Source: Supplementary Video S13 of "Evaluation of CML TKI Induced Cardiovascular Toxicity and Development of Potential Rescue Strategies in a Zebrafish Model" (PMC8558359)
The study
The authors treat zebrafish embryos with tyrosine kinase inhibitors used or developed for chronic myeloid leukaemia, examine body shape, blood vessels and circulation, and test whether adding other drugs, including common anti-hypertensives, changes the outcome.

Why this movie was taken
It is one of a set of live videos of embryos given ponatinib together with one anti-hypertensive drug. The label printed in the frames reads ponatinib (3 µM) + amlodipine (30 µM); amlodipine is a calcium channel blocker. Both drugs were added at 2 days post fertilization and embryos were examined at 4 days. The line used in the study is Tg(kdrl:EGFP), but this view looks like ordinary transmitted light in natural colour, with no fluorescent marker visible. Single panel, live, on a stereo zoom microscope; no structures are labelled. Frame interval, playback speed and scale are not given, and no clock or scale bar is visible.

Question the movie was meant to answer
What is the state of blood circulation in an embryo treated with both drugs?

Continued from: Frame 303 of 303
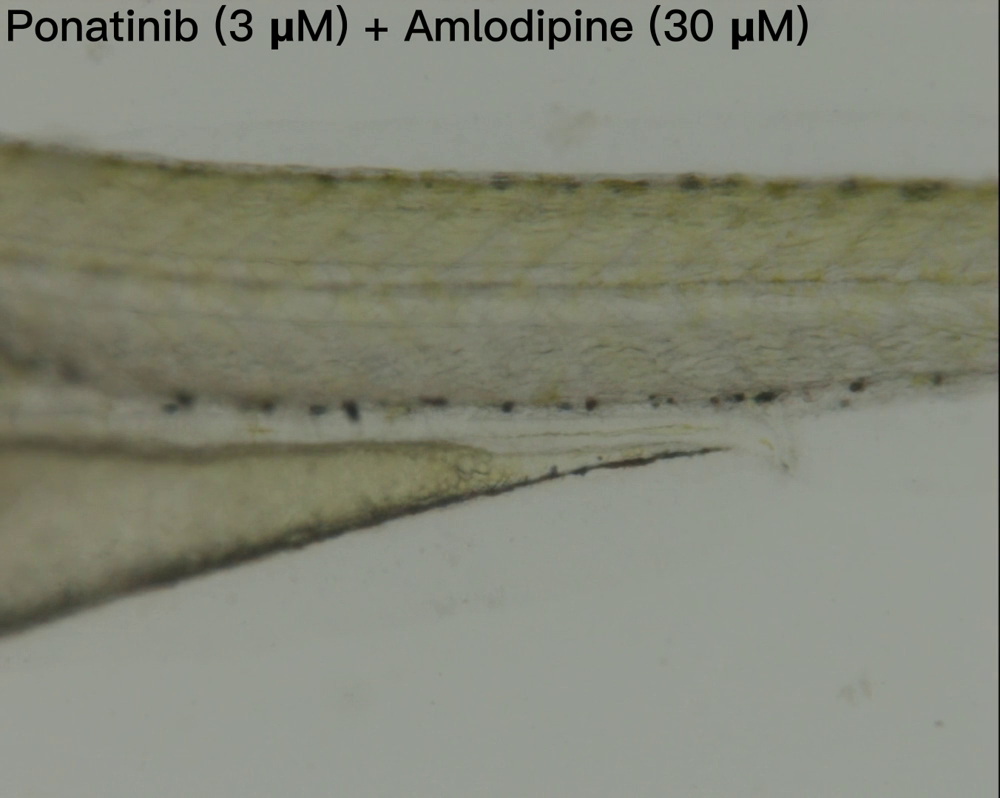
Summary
In a 4-day zebrafish, the heart drives red cells tailward through the dorsal aorta beneath the notochord. They return through the cardinal vein, with intersegmental vessels linking the two. Ponatinib inhibits VEGF receptors and other kinases that support vessels and heart. Amlodipine blocks L-type calcium channels, which relaxes arteries, but zebrafish heart muscle also needs these channels for most of its force (PMC4418605).

In this embryo, no blood moved visibly through the trunk from frame 1 to frame 303; real time is unknown. Muscle blocks kept their outlines without spreading opacity. The whole trunk settled slowly by up to about 2% of its depth, which is drift and not a pulse. The gut did move. From about frame 106, its boundary with the yolk toward the head sagged, and by the end the low point had shifted headward by about a sixth of the trunk's depth. This is probably slow gut movement, which suggests living, contractile tissue, although a passive yolk shift is possible.

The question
The movie answers the question for the trunk: this embryo has no detectable blood flow under ponatinib plus amlodipine. The study's companion recordings make this firmer. Red cells visibly stream headward in the vein of a vehicle-treated embryo, and move more slowly in one given ponatinib plus acebutolol, so comparable flow would have been seen here. An embryo on ponatinib alone also shows no visible trunk flow. Amlodipine therefore did not visibly protect circulation in this embryo.

The frames cannot prove complete arrest. Muscle overlies the main vessels, and very sparse or cell-free flow could be missed. The heart is out of view, and its beat does not visibly tug the trunk even in the vehicle embryo, so pump failure, vessel loss and red-cell shortage remain possible. In other work, ponatinib alone caused arrhythmia and reduced cardiac output in larvae (PMC9570146). One embryo per condition cannot show how common each outcome is or whether amlodipine added harm.

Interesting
1. The gut moves headward while the blood stands still. Other work describes regular gut movements at 4 days, about 1.4 a minute, travelling tailward in the rear gut (PMC8821699); this one runs the other way, further forward. I am fairly sure of the movement but less sure that gut muscle, rather than the yolk surface, drives it. Longer recording with a smooth-muscle calcium reporter, with and without amlodipine, would test both the source and the drug's effect.

2. The trunk vein holds little visible blood. Its reddish tinge is about half that of the vehicle embryo, whereas a dasatinib-treated embryo without visible flow has strong red pools. Blood may have gathered elsewhere or red cells may be few, but focus also differs. Confidence is low. A red-cell reporter imaged from heart to tail would decide.

3. A thick yolk wedge remains, with globules at its rear tip, and a broader clear space lies above it than in the vehicle embryo. Poor circulation may slow lipid export and let fluid build up, or toxicity may delay development. I am fairly sure of the shapes but unsure of the cause. Daily yolk measurements, lipid staining and a dye injected into the blood, compared with embryos lacking a heartbeat for other reasons, would help.

